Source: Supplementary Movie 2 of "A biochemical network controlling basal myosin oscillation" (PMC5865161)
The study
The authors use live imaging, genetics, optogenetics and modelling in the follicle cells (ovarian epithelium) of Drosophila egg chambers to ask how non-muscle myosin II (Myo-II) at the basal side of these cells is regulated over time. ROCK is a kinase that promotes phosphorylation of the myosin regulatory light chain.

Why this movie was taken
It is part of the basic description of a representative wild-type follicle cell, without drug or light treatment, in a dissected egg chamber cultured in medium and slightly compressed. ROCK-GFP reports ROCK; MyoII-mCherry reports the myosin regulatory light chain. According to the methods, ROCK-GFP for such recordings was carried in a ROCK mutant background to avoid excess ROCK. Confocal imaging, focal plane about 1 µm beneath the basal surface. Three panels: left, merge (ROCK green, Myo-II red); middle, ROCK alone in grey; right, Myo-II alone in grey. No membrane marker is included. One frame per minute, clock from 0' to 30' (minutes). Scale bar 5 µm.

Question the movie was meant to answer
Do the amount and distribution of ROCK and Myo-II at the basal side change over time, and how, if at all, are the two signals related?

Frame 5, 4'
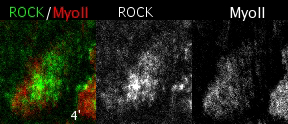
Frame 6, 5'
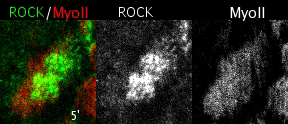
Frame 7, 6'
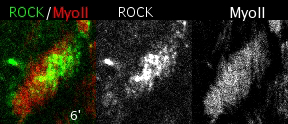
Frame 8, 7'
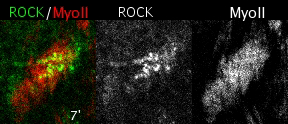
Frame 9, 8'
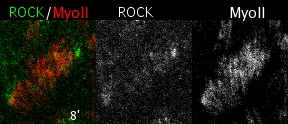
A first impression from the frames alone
Basal ROCK itself pulses about every eight minutes and leads Myo-II on both the rise and the fall. Seen: ROCK fills the basal area from near background at 4-5', 11-12', 19-20' and 27-28', and is almost gone by 8-9', 16-17' and 25'. Myo-II climbs later (5-6', 12-13', 21-22', 29-30') and still covers a broad field when ROCK has largely collapsed (8', 15-16', 24'). The order is the same in every pulse, most cleanly at 19-20', where ROCK spreads before Myo-II changes. Known: ROCK promotes light-chain phosphorylation and filament assembly. Inferred: cytosolic ROCK is periodically captured at the basal cortex, and this paces myosin. The correlation alone does not show causation.

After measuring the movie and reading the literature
Myosin's activating kinase pulses first, myosin follows
At the base of fly egg-chamber cells, the enzyme that switches on myosin repeatedly gathers and drains away about every eight minutes, and myosin rises and falls roughly one to two minutes behind it, as the source paper already reports and plots.

Causation cannot be tested in this movie: it has no perturbation and no inert marker, and it is sampled once a minute. The timing can.

Follicle cells around the fly egg squeeze rhythmically through myosin at their base. The first reader saw that ROCK, the kinase that activates myosin, also comes and goes, and comes first. The pixels agree. In the central cell ROCK returns to background between peaks at 5', 12', 21' and 29'; myosin peaks at 7', 14' and 23'. Both repeat at about 8 minutes, with ROCK 1.36 min ahead. Across the three wild-type cells I could measure, in two movies, ROCK leads in 10 of 10 rises and 9 of 9 complete falls. Some rise leads are shorter than a frame interval and rest on interpolation.

Focus drift is unlikely: the colours peak at different times, the neighbour beats out of step, and far ROCK background does not follow the cell. Evidence that is weaker than I would like: correlation-height tests give p 0.053 and 0.19, because there are few cycles, and the Rho1 and phosphatase comparators show small nominal correlations within chance. In the light-trapped cell the ROCK lead is weak.

The likely explanation is that ROCK drives myosin, which exchanges more slowly. A slow follower driven by the ROCK trace reproduces myosin in the central cell (r 0.90), though it was fitted there, and a reverse fit also works moderately. The paper supplies the causal evidence: altering ROCK changes amplitude and period, and trapping it lowers myosin. Capture from the cytosol is not shown. The authors describe cytoplasmic exchange plus spread from junctional Rho1, with phosphatase feedback; I saw no consistent inward spread in this cell.

The finding is the paper's own. Its text says ROCK precedes myosin by nearly one minute, citing this movie. Figure 2e-f plots what looks like this cell, and Figure 2j and 2l give the average. Supplementary Figures 6 and 7 were also viewed; they give the modelled delay, and for Movie 7 only ROCK cluster area.

One small thing remains. The lead is longer on the fall than the rise in 9 of 9 pulses. The published model, as I simulated it, gives nearly equal leads, but a simple slow follower of the skewed ROCK trace already produces the difference. It needs no new biology. The result is real, correctly described and already published.

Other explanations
Focus or stage movement (about 3%): for, no inert marker, and far Myo-II background correlates weakly (r 0.26). Against, the two channels peak at different times, Myo-II is bright when ROCK is at background (8', 16'), neighbour and central cell are out of step, far ROCK background is uncorrelated.
Imaging or display lag (about 2%): against, display scaling cannot shift a correlation peak; the paper's MyoII-GFP/MyoII-mCherry control peaks at 0.
Shared upstream timer acting on ROCK fast and Myo-II slowly (about 10%): for, the lag alone fits, and Rho1 in Movie 1 has a nominal +2 min correlation (r 0.65, chance p 0.43). Against, the paper finds no prominent Rho1 pulse (n = 22 Rho1-GFP, n = 18 FRET), and ROCK perturbation changes the rhythm.
Myo-II contraction gathering ROCK (under 5%): for, the reverse regression fits. Against, ROCK leads, and dominant-negative myosin heavy chain leaves Myo-II oscillation and basal ROCK level unchanged.

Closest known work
PMC5865161 (source, opened): the nearest, with same cell type, reporters, movie and lead. It averages about 1.0 min; I get 1.36 min in this one cell. Left as new: only the rise/fall asymmetry.
PMC5399299 (opened in part, same group, 2017): medio-basal ROCK and Myo-II intensity and oscillation, controlled by adhesion; no ROCK-Myo-II delay in the passages read.
PMC4759631 (opened in part, 2016): basal Myo-II and F-actin pulses, Flw control, modelled period 6-8 min, actin about 42 s ahead of myosin in about 54% of 19 cases; no ROCK delay in the passages read.
PMC11001887 (not opened, opening text only).

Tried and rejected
Edge-to-centre rings and axis profiles for inward ROCK flow: no consistent order at 1-min sampling. Reverse regression does not settle direction. Phase-randomised tests underpowered: p 0.053, 0.19. Rho1 and MBS comparators are not a clean zero: nominal r 0.65 at +2 min and 0.47 at +3.5 min, both within chance, and the whole-cell mask does not reproduce the paper's local MBS lag. LARIAT total ROCK nearly flat while Myo-II pulses looked like evidence against pacing; the median pixel brought back weak leading fluctuations (CV 0.08), but background there also varied, so it supports neither side strongly. A separate timer for myosin release: dropped, because a linear follower reproduces the asymmetry. Searches found no closer paper.

